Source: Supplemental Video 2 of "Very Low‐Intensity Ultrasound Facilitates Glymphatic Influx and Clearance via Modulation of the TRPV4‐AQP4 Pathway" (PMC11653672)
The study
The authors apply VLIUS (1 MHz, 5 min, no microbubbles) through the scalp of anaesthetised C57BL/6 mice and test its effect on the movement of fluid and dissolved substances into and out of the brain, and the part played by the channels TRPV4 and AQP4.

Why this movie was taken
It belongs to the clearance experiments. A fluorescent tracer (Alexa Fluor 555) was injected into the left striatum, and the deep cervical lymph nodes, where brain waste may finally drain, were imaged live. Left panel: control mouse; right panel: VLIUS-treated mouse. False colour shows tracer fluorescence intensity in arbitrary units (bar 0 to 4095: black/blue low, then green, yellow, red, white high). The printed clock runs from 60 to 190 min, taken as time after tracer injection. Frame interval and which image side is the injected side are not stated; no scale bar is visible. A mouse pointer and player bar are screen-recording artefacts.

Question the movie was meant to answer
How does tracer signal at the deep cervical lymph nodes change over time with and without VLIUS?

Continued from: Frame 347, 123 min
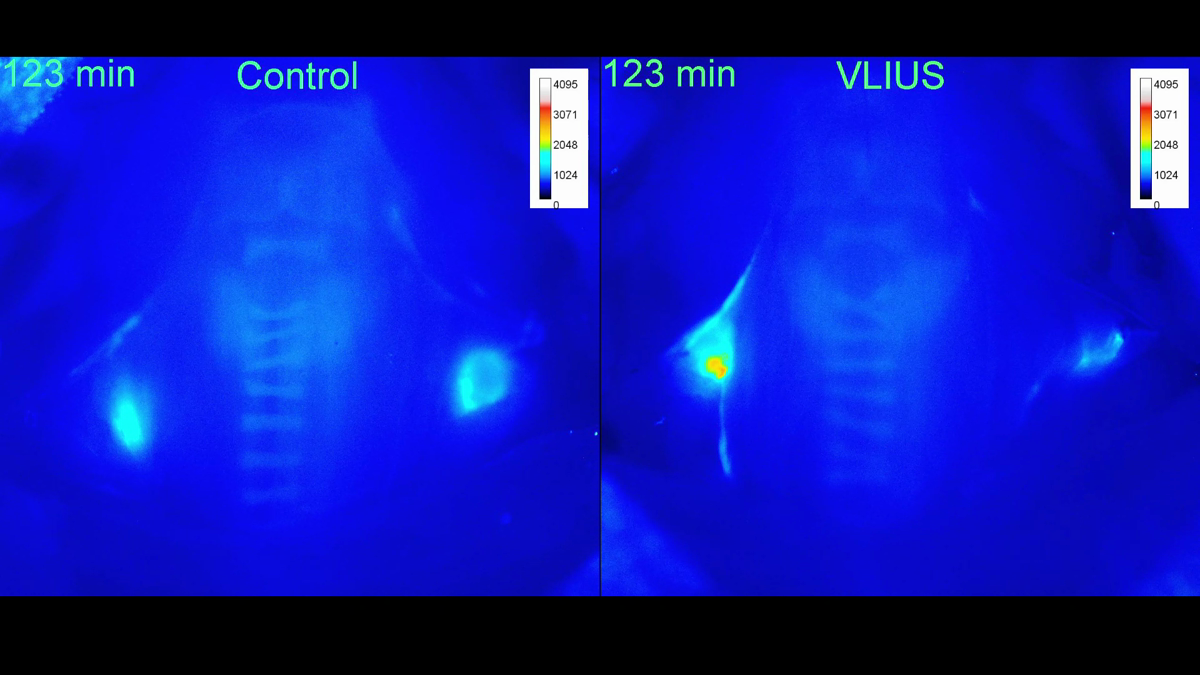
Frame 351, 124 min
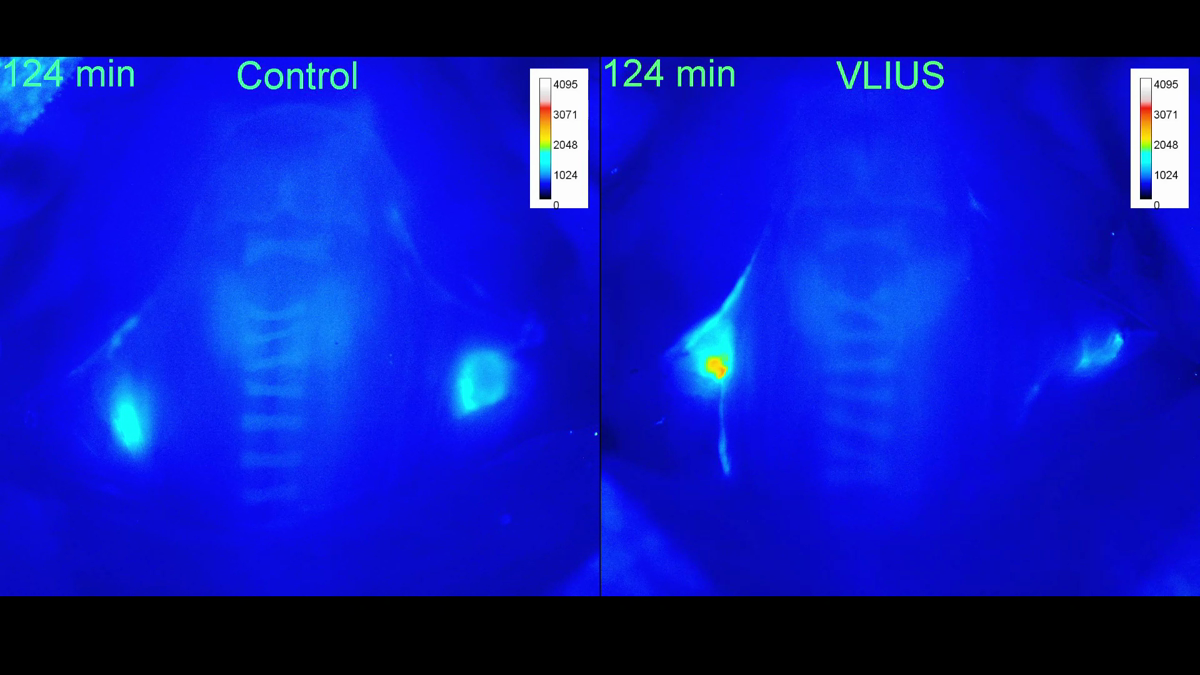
Both mice probably keep filling over this minute, but too slowly for the eye to catch. The control's two nodes and the VLIUS mouse's larger node had each been gaining roughly 10 to 20 units a minute, and the small change here fits that pace, so the still appearance does not show that tracer entering and leaving has come into balance. In the VLIUS mouse, the focus near the larger node's exit stays at about 2500 units without spreading, and its incoming vessel and caudal strand hold steady. A pulse of lymph passing through would probably have shifted or faded, so a held pool of tracer remains the better reading, though one minute is a weak test.

Across the airway, the hooked structure keeps its shape, and the faint strand running from it toward the midline and chest looks slightly more continuous. The whole VLIUS neck darkened briefly, which exaggerates this, but the strand has been strengthening for several minutes in the same place, which suits an outgoing vessel. The comparison between animals stands as before.

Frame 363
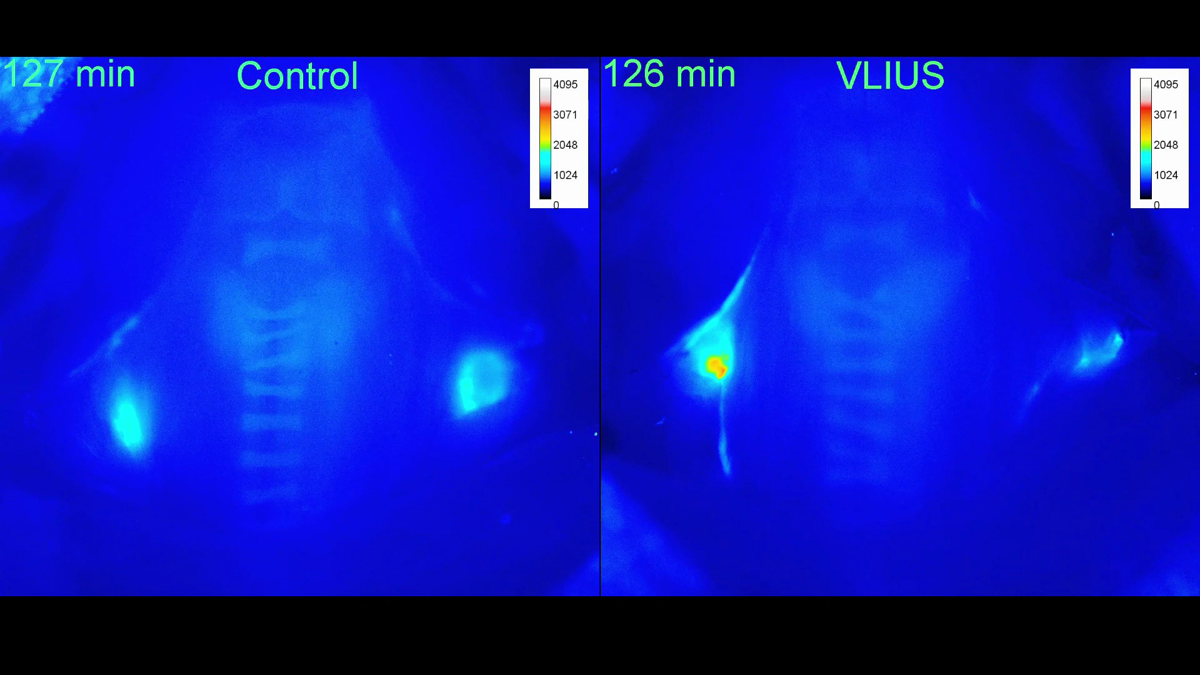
Both mice keep accumulating tracer slowly in the same vessels and nodes: over these two to three minutes each control node gains about 25 units, the same pace as before, so this is continued filling rather than balance. In the VLIUS mouse, the region around the focus near the larger node's exit gains about as much, although that neck flickers darker more than once in this stretch. The focus itself stays near 2500 units and does not shift caudally, which slightly strengthens the case for a held pool over a passing pulse.

Across the airway, the strand leaving the hooked structure keeps its course and strengthens a little, and its small brighter segment stays in place. A fixed segment suits tracer lying in a wider or shallower stretch of an outgoing vessel, perhaps between valves, rather than a bolus travelling toward the chest. Steady brightness would not mean still lymph, since flow carrying a constant tracer concentration would look the same.

The animals gain at similar rates here, so this interval adds nothing to the VLIUS comparison.

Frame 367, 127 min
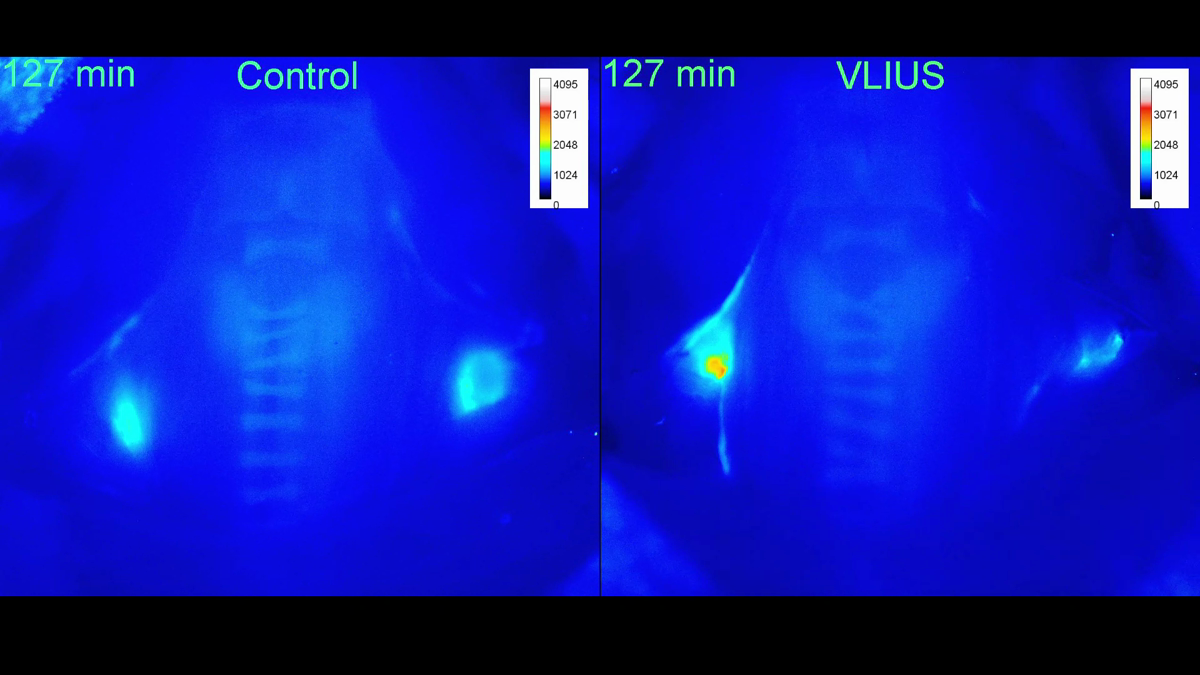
Neither mouse's drainage visibly changed over this interval of a minute or less, which is expected when nodes gain only about 10 units a minute. In the VLIUS mouse, the focus near the larger node's exit stays at about 2500 units, and the vessels on either side of that node keep their brightness and length apart from another brief darkening of the whole neck. Across the airway, the hooked structure and the brighter segment of its outgoing strand also stay in place, with only flicker-sized differences in contrast.

Both control nodes hold their signal to within that small gain. In other work, mouse deep cervical lymphatics have contractile segments, but isolated pieces near the nodes mostly did not contract spontaneously (PMC10808075), so pumping here could be weak, or too quick for this sampling to show. Constant signal therefore cannot separate steady flow from stalled lymph, and the interval adds nothing to the VLIUS comparison.

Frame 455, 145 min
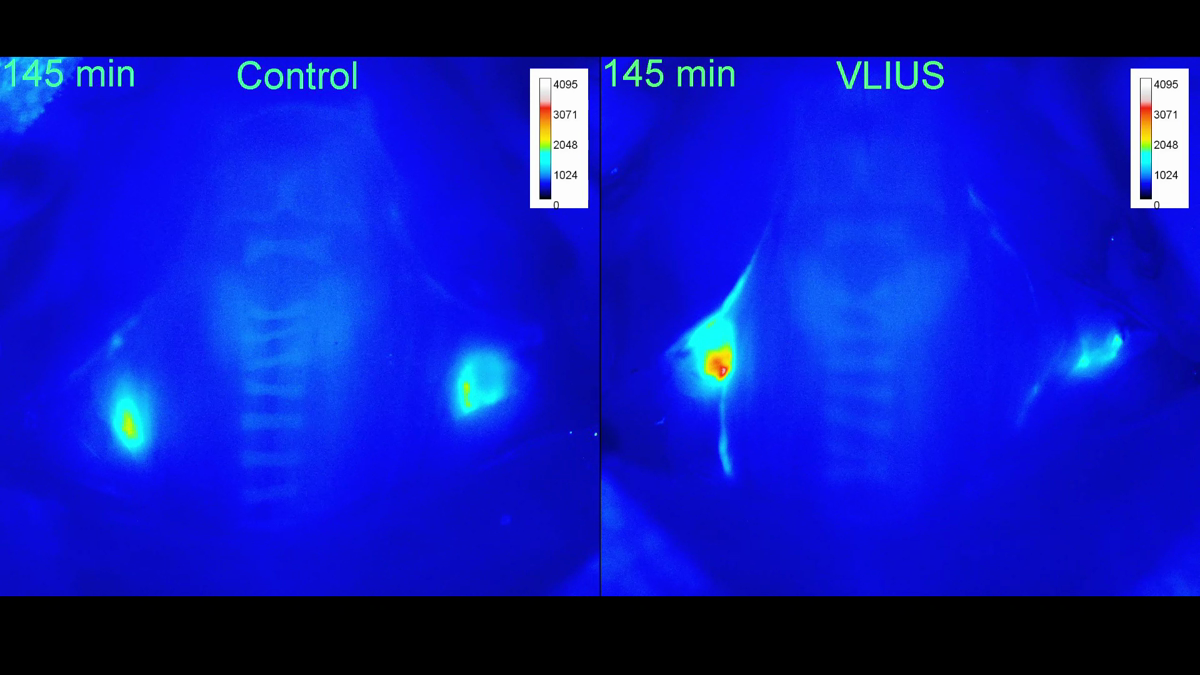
Nodes in both mice go on accumulating tracer at about the pace of the preceding half hour, apart from the control's second node, which is slowing. In the control, the first node's core passes about 2000 units from about 138 min and a focus on the second node's airway-facing edge reaches about 2000 by 145 min, while the oblique vessel, head-side strand and side loop dim. Gain despite weaker visible inflow favours retention, perhaps by sinus macrophages. In other work, fluid also crosses the walls of nodal blood vessels, in a direction set by local pressures (PMC6746739), so water loss could concentrate a tracer too large to follow.

In the VLIUS mouse, the focus near the larger node's exit widens and rises to about 3000 units. Its incoming vessel and caudal strand brighten too, by about a quarter, so fresh delivery is still adding to what the node keeps. Across the airway, the faint head-side mark extends into a thin strand from about 134-138 min, curving toward the hooked node, which brightens modestly. It could be an incoming vessel or one running past; its end is not yet visible.

VLIUS keeps the higher peak and, summed over both sides, has now drawn level with the control.

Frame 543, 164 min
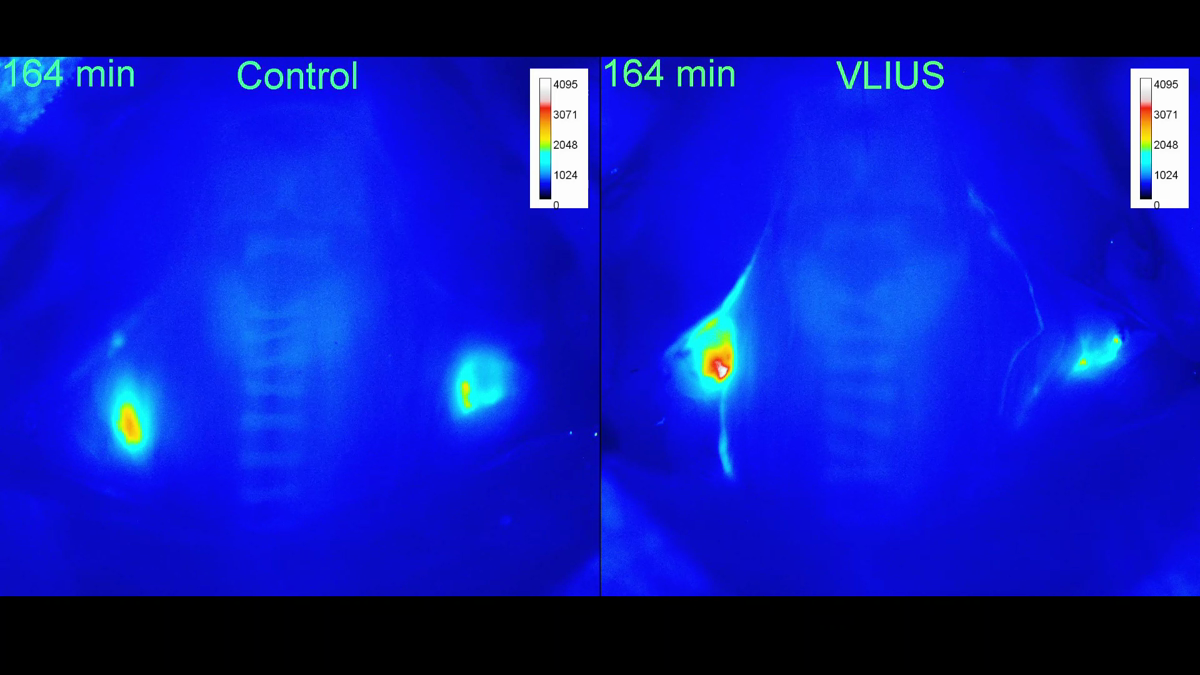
The VLIUS mouse opens a longer drainage path across the airway, while its larger node keeps concentrating tracer. The thin head-side strand lengthens toward the chest, reaches a bend beside the hooked node by about 153 min, then turns medially; by about 161-164 min its lower stretch runs parallel to the strand leaving that node, with a gap between them and no junction in view. It is therefore more likely a separate collector that bypasses this node than one ending in it, though vessels at different depths could hide a connection. Its slow lengthening over half an hour probably marks tracer concentration rising to a visible level along the vessel, since lymph itself should cross so short a distance sooner. The hooked node still gains small foci near 2000 units.

In the larger node, the exit focus broadens and its core passes about 3500 units, near the top of the scale, so further gain there may be hidden. A smaller focus strengthens where the afferent vessel enters, suggesting accumulation in inlet sinuses too.

The control's first node core rises to roughly 2500 units while its second node barely gains. Its head-side strand fades further and the oblique vessel stays faint, which again favours retention, but the spot where that vessel branches begins to brighten again. VLIUS leads in peak signal and visible vessels, in one animal.

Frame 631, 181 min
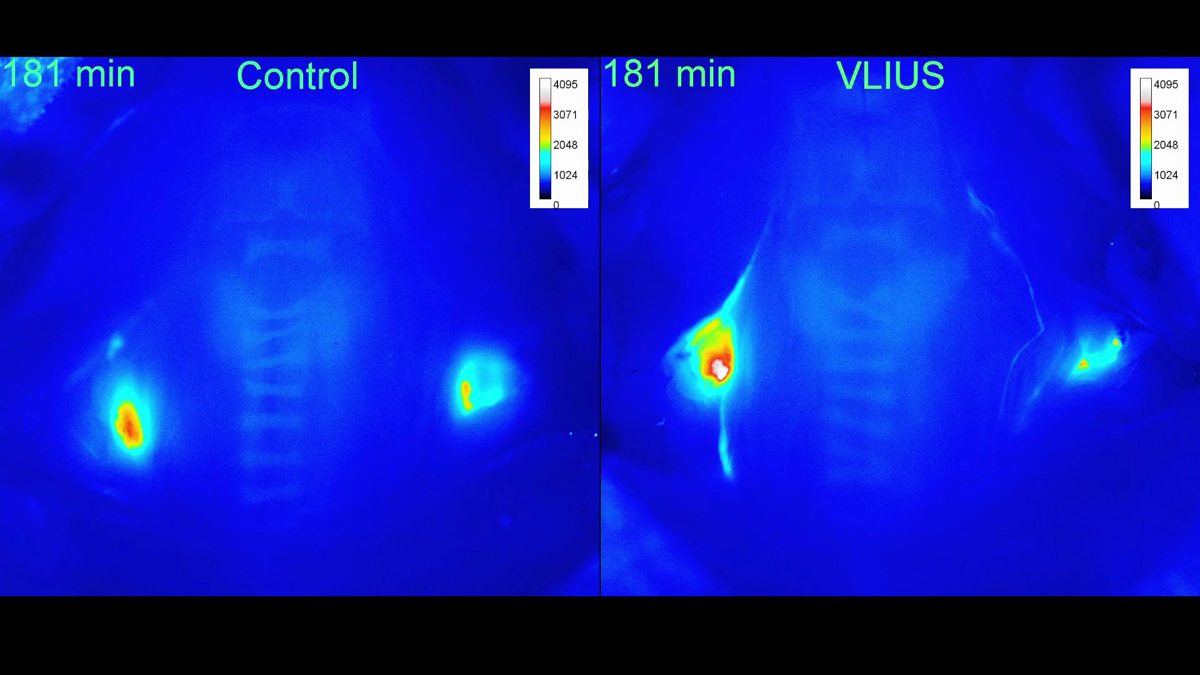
The VLIUS mouse's larger node keeps accumulating tracer, and its two bright pools are joining. The pool near the entering vessel broadens toward the chest, and the tissue between it and the exit focus climbs to roughly 2000-2500 units by 181 min. The near-ceiling core also widens gradually, so its true peak is probably underestimated. The afferent vessel is nearly steady and the caudal strand brightens by about a fifth, so the node releases somewhat more tracer while still gaining; retention or concentration within it explains this better than a surge of lymph. Tracer may now fill deeper sinuses in the formerly darker interior, though light scattered from the bright pools would contribute.

Across the airway, the long strand holds its course and brightness with no further advance, still without a visible junction with the hooked node or its outflow; that node gains little.

The control's first node core enlarges and reaches roughly 2800 units, while its second node gains only slightly at its airway-facing focus. The spot beside its upper trachea, where the oblique vessel branches, also brightens by over a third, so tracer is still arriving or being held there even though the vessel itself is faint. Neither animal shows net nodal washout. VLIUS keeps the higher peak, but nodal signal reflects delivery minus loss, not brain clearance alone.

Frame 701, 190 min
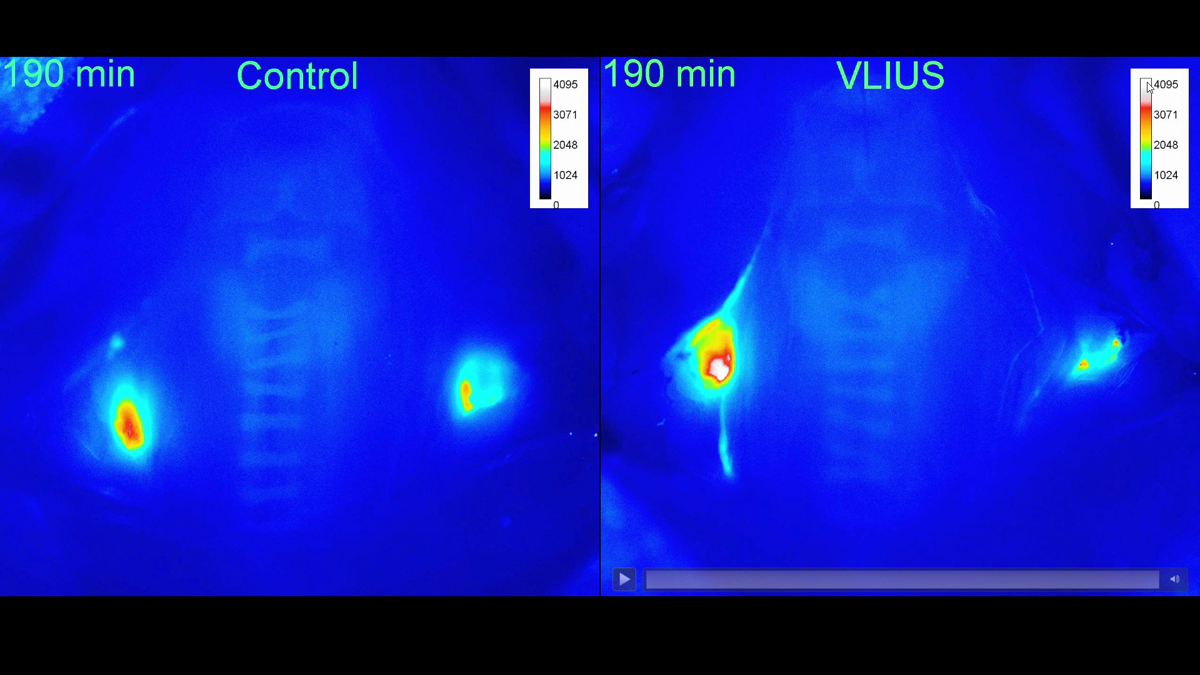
The VLIUS mouse's larger node is still accumulating tracer at 190 min. Its near-ceiling exit pool roughly doubles in area from 181 min and keeps widening until the clock reaches 190, after which the movie is a held picture, so nothing here shows filling coming to an end. The tissue joining it to the inlet pool rises to a more continuous 2000-2500 units or above. The entering vessel and caudal strand stay nearly steady, so retention or concentration in the sinuses remains the likelier cause.

Across the airway, the long strand fades from about 183 min, losing about half its contrast, most clearly in the stretch above its bend. The strand leaving the hooked node and the foci within it keep their signal, so image softening cannot explain the loss. Tracer supply through that collector is probably easing, head side first.

The control's first node also gains, by about a tenth at its core to roughly 3000 units, without slowing; its second gains slightly. Overall, the control's nodal signal appeared first, but VLIUS reached the higher peak with more visible vessels, while the signal summed over both sides ended within about a tenth of the control's. That is compatible with enhanced drainage, but two mice cannot establish it or identify a role for TRPV4 or AQP4.

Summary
Tracer placed in the striatum must cross brain tissue, enter cerebrospinal fluid or other exit routes, and reach lymphatics before the deep cervical nodes can filter it; nodal signal therefore reflects delivery minus loss. At 60 min neither mouse had clear nodal filling. The control's drainage appeared first: a spot beside the upper trachea from 62-65 min, probably a branching incoming vessel, then a node whose rise begins at about 64 min and is plain from 68 min. The VLIUS mouse showed an afferent vessel by 81 min, then a filling node and a caudal efferent strand by about 84-89 min. Both mice drained on both sides by 112 min. The nodes then gained without a true pause to 190 min, though the control's second node slowed after about 130 min. The VLIUS node's exit focus rose from about 2000 units at 112 min to near the scale's ceiling by 164-190 min; the control's first node reached about 3000. In the control, nodes gained while the oblique vessel and head-side strand dimmed, which favours retention or concentration in nodal sinuses; in the VLIUS mouse the larger node's vessels brightened as well, so continued delivery contributes. Neither mouse showed net nodal washout.

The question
Partly answered. Tracer signal rises at the deep cervical nodes in both mice. It becomes visible earlier in the control (65 min frame; node by 79 min), but the VLIUS mouse reaches a higher peak in its larger node from 112 min onward, clearest at 127 and 190 min, and shows more visible vessels late in the movie. The advantage is not uniform: the rise summed over both sides is larger in the control until about 134-138 min, and at 190 min VLIUS is only about a tenth higher, a figure that is approximate because the false-colour scale is coarse in its middle and near its ceiling. This is compatible with enhanced drainage after VLIUS, but one mouse per group and possible differences in injection, exposure or node depth prevent a firm conclusion. The movie does not test TRPV4 or AQP4.

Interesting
First, control nodes brighten while the oblique vessel and head-side strand dim (127 to 190 min), although the spot where the oblique vessel branches brightens again from about 145 min. Nodes may retain tracer in macrophages, as mouse nodes draining skin do in their medullary sinuses (PMC9251010), or concentrate it by losing water to blood. Retention or concentration is fairly likely; the mechanism is a guess. Sectioning nodes with macrophage and sinus markers, and comparing tracer sizes, would test it.

Second, the VLIUS node's brightest pool begins beside its efferent strand, and a second pool grows near its inlet. From 127 to 190 min the signal around the exit pool roughly doubles above background, while the afferent vessel gains about a third and the efferent strand about 70 percent, so the node seems both to receive more and to hold more. Medullary and inlet sinuses may trap tracer, though tissue thickness could mislead. Confidence is moderate; light-sheet imaging of cleared nodes would locate it.

Third, a long strand in the VLIUS mouse becomes visible from head to chest between about 134 and 164 min, passes beside the hooked node and runs parallel to its outflow without a visible junction, then loses about half its contrast from about 183 min. It may be a collector bypassing the node. Confidence is low, because vessels at different depths can hide a connection; three-dimensional lymphatic staining and faster imaging of tracer flow would test this in more mice.

